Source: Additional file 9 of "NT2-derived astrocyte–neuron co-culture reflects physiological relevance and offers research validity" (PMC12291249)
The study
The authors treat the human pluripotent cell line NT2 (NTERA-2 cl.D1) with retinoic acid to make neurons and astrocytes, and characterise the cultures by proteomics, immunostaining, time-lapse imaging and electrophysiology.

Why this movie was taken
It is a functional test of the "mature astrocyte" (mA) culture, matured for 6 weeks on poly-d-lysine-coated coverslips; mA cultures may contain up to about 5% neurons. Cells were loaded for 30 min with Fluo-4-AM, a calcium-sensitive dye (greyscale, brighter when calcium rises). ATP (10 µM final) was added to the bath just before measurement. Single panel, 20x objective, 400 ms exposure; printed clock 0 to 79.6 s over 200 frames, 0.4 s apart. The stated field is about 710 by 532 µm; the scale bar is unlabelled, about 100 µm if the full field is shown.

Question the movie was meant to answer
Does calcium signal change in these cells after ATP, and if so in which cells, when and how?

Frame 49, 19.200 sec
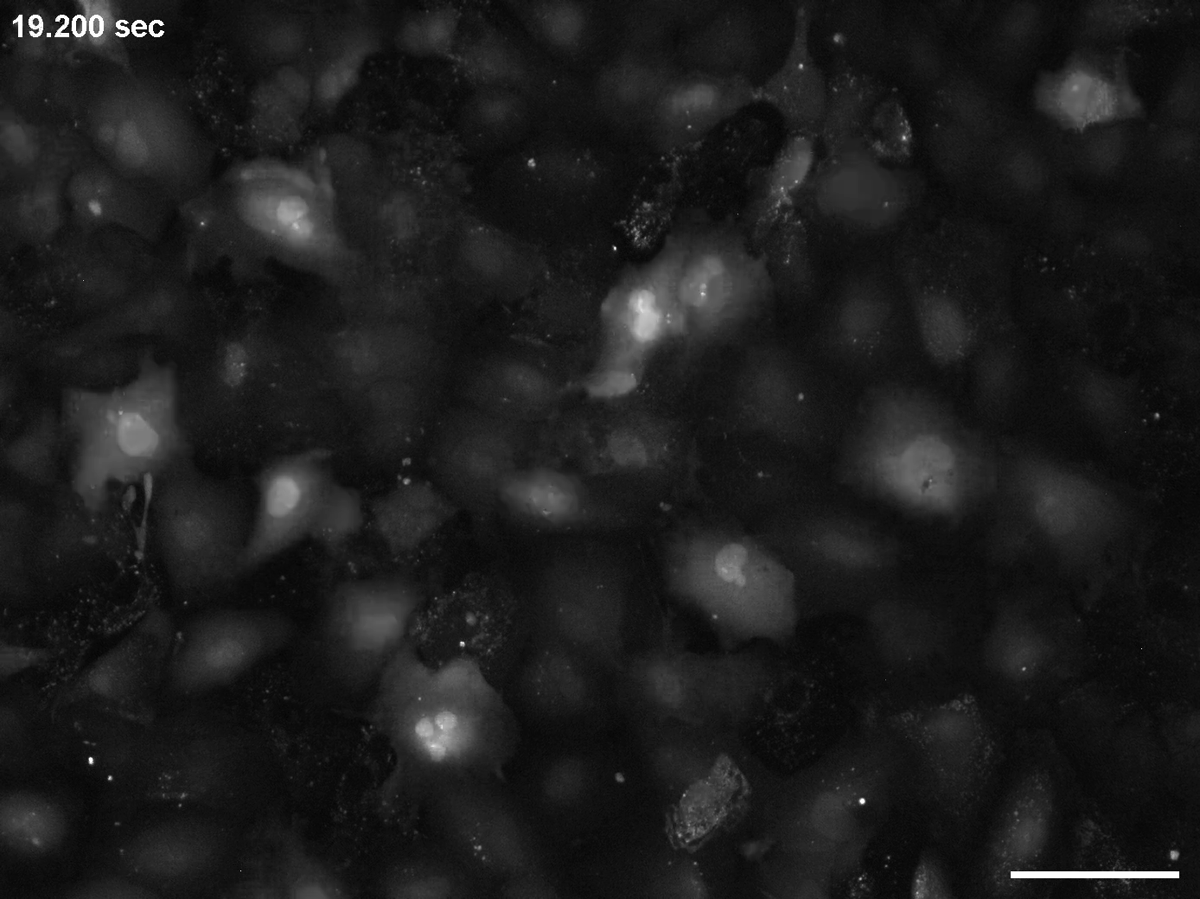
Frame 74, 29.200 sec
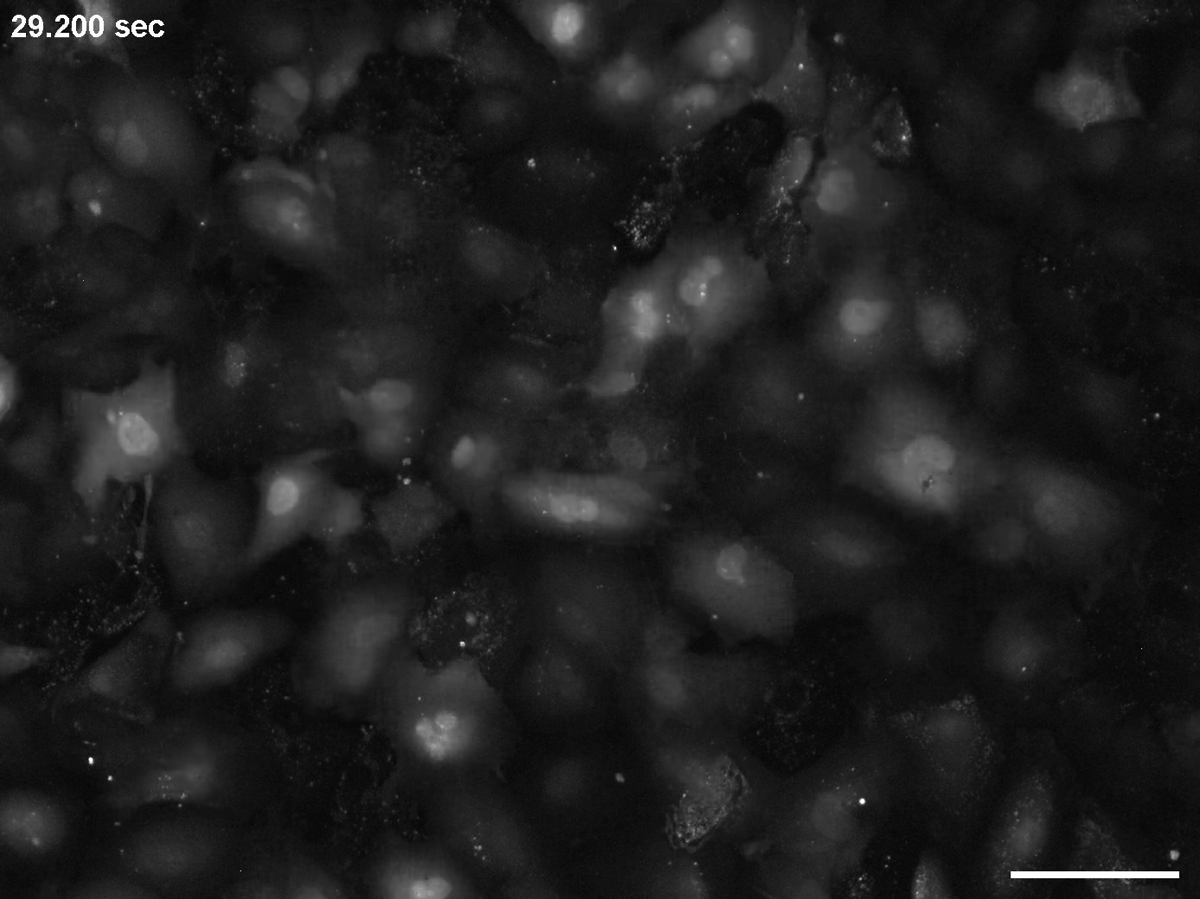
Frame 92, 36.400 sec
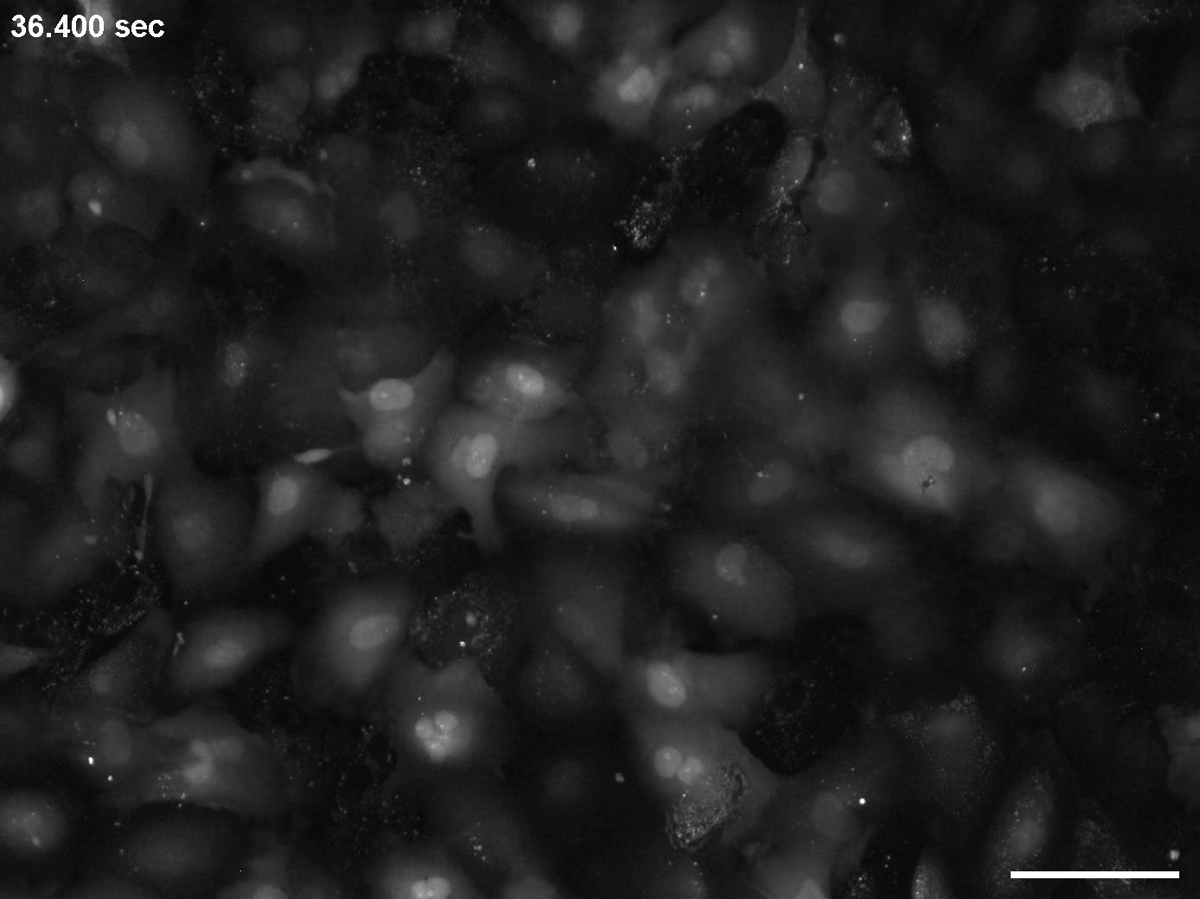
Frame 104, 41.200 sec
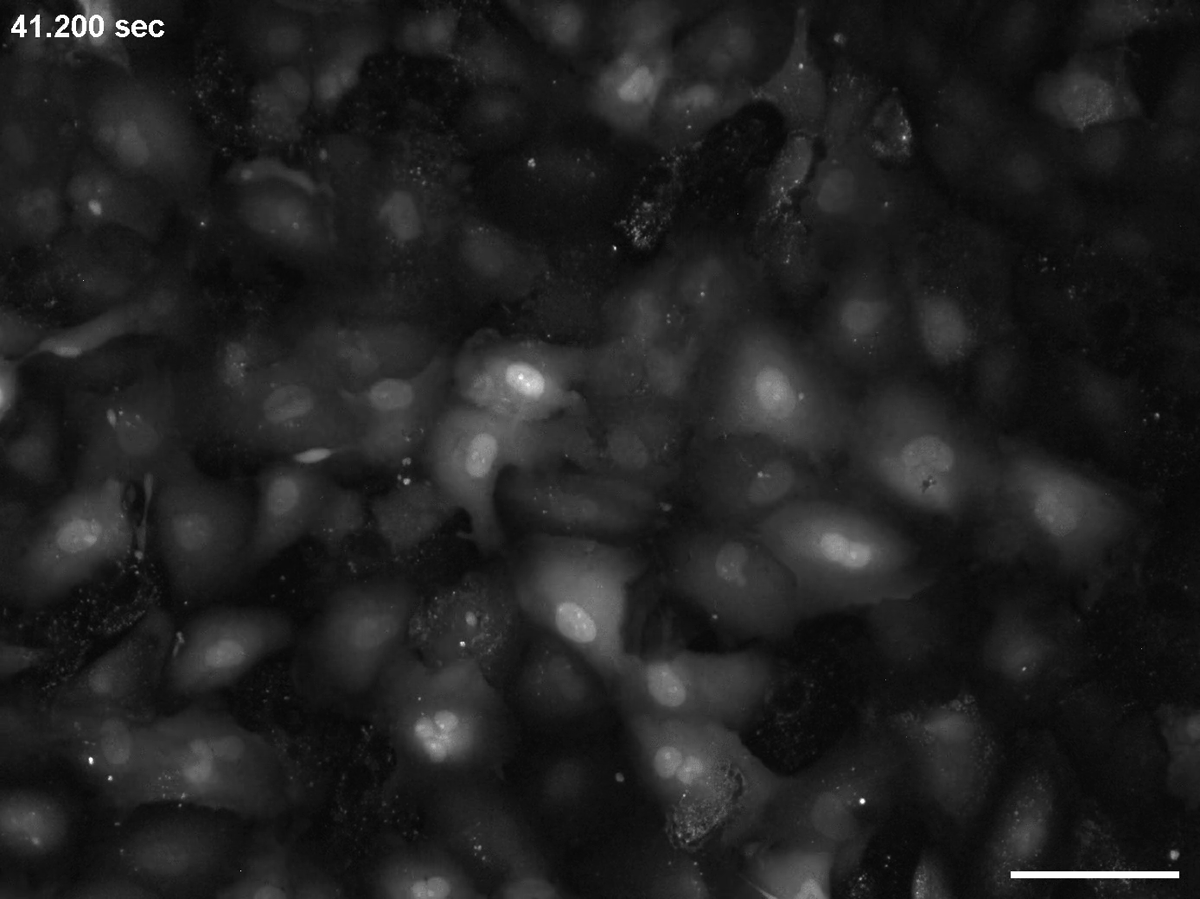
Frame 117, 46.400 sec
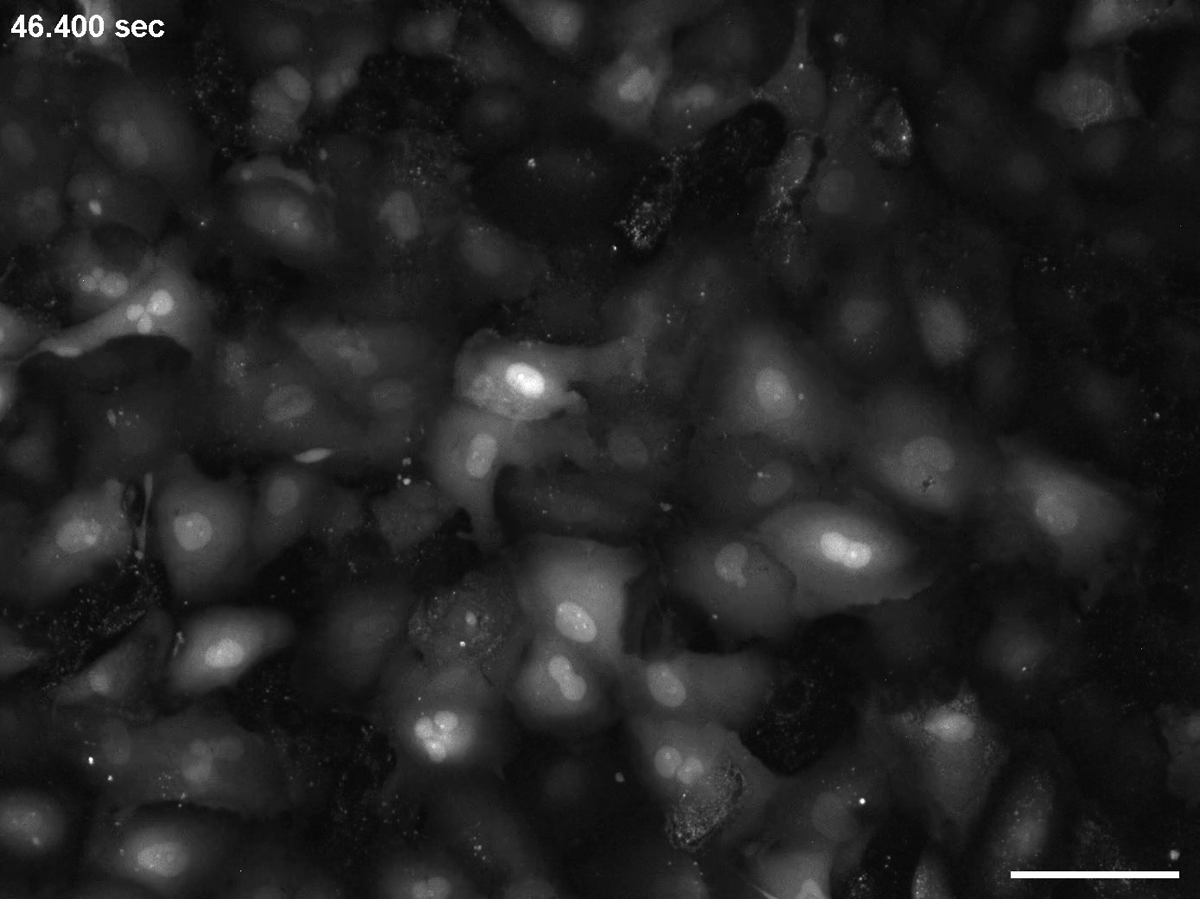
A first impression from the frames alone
A cohort that fired together at about 12-19 s seems to fire again together at about 57-79 s. Seen: several separate cells lit in the early burst and again late. By the notes' onset times, the central elongated cell repeats after about 45 s, its far-side neighbour after about 50 s, the star-shaped cell after about 53 s, and the tapered and below-centre elongated cells after about 56 s. The small cell beside the dark clump is bright near 18 s and again at 77-79.6 s. Most are quiet or much dimmer in between. Known: IP3-driven oscillators need time for stores and receptors to recover. Inference: unconnected cells may share a recovery time of roughly 45-60 s, giving the culture a loose echo of its first response that a search for travelling waves or neighbour synchrony would miss. Other cells repeat at 13-37 s, so there may be a fast and a slow class. The 80 s recording limits which intervals can be seen, so the grouping could be a selection effect.

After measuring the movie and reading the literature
Early-firing cells refire, no shared clock shown
After ATP, the 12 astrocyte-like cells that first lit up at 11-20 seconds nearly all lit up again within the 80-second film, but after gaps of about 13 to 56 seconds, which looks like ordinary cell-by-cell calcium oscillation and gives no evidence of a joint second round.

First, what is missing: there is one 80 s recording, no unstimulated control and no drug, so neither dependence on ATP nor mechanism is tested, and replication is impossible (the other two movies are not calcium recordings).

Astrocytes often fire calcium spikes repeatedly in ATP. The claim was that a group firing at about 12-19 s fires together again at 57-79 s because its cells share a recovery time.

The repeat firing is real. Six of six named cells show two rises, 46-56 s apart. The field does not drift and the second rises survive subtraction of surrounding glow.

The grouping is not supported. Among 57 cells, 12 first fired at 11-20 s. All 12 repeated (9 of 11 under the strictest rule), but after 12.8 to 55.6 s. Four of the six left out of the finding repeat after only 13-33 s. Second onset is unrelated to first (r = 0.04), and the interval spread equals that from shuffling or from random draws in the remaining record (p = 0.46, 0.63). A positive control shows what this means: one interval shared by all 12 cells would always have been detected by the random-draw test, but one shared by eight would have been missed about half the time. Eight of the 12 intervals do lie at 46-56 s, and the named six are tight (p = 0.02 before correction). After allowing for choosing six from 12, chance matches them in 21-64% of trials. A slow subset is therefore possible but unproven. Field-wide onsets peak at 30-50 s, not late.

A broad recovery time is better supported. No cell repeated before 12.8 s, and the pooled repeat rate rose with time since the first spike. A single interval law still misfits: it expects 9 repeats in the cohort (12 seen) and 5 among 13 cells starting at 30-40 s (2 seen). Early cells may be more responsive, but that depends on the onset rule. IP3-receptor or store recovery is inferred.

NT2-derived astrocytes are already known to oscillate under sustained ATP (PMC3342170), and cultured astrocytes to have random intervals above a recovery time (PMC2917103). The source paper reports only calcium wave propagation; no figure I viewed plots calcium.

One post hoc lead remains: wider first transients precede longer waits (Spearman 0.79, 22 cells), beyond the constraint that a transient cannot outlast its interval, though seven single-firing cells could not be scored. Ten-minute recordings with an unstimulated control would test it.

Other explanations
1. A shared 45-60 s recovery time in a subset of early cells. For: 8 of 12 intervals at 46-56 s. Against: not above chance once selection is allowed; 4 of 12 repeat at 13-33 s. Low power for a subset, so open: 15%. For the whole cohort: excluded. 
2. Discrete fast and slow classes. BIC 180.9 (one) v 181.5 (two), n = 22: undecided. 
3. Late external event at 57-79 s. Onsets per 10 s are 5, 13, 7, 15, 16, 10, 8, 9, no late burst: 3%. 
4. Neighbour recruitment repeated along one path. For: the central cell precedes its neighbour in both rounds (1 pair). Against: Mantel p = 0.18 over 12 cells; the small cell's first onset falls between theirs. Coupling was not tested, so 'unconnected' is unproven. 
5. Glow from neighbours. Rejected for the bright cells; weak second rises (cells 40, 7) uncertain. 
6. Record length. It limits late starters and favours repeats in early starters, but intervals in early cells stop at 56 s with 60-76 s available.

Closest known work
PMC3342170 (opened), nearest: NT2-derived astrocytes with Fluo-4. Same: sustained ATP raises the number of regularly oscillating astrocytes (3 to 11.3, n = 3); spontaneous mean interval 93.1 s; waves depend on gap junctions and purinergic signalling. Left as new: only a first-to-second interval analysis by onset time, with a negative result. 
PMC2917103 (opened): unstimulated cultured astrocytes; random intervals of tens of seconds above a recovery time of about 20 s. 
PMC5660282 (opened): ATP-evoked single-peak, multi-peak, plateau and long-lasting responses; mouse slices, focal ATP. 
PMC10754692 (opened): theory of refractoriness in IP3 spiking. 
PMC5226819, PMC5646906: search results only.

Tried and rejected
Shared interval for the whole cohort (with positive control); best-six-of-twelve correction; two classes (undecided); distance dependence (Mantel p = 0.18); early responders repeating sooner (rule-dependent); truncation as the sole cause (early cells finish by 56 s).

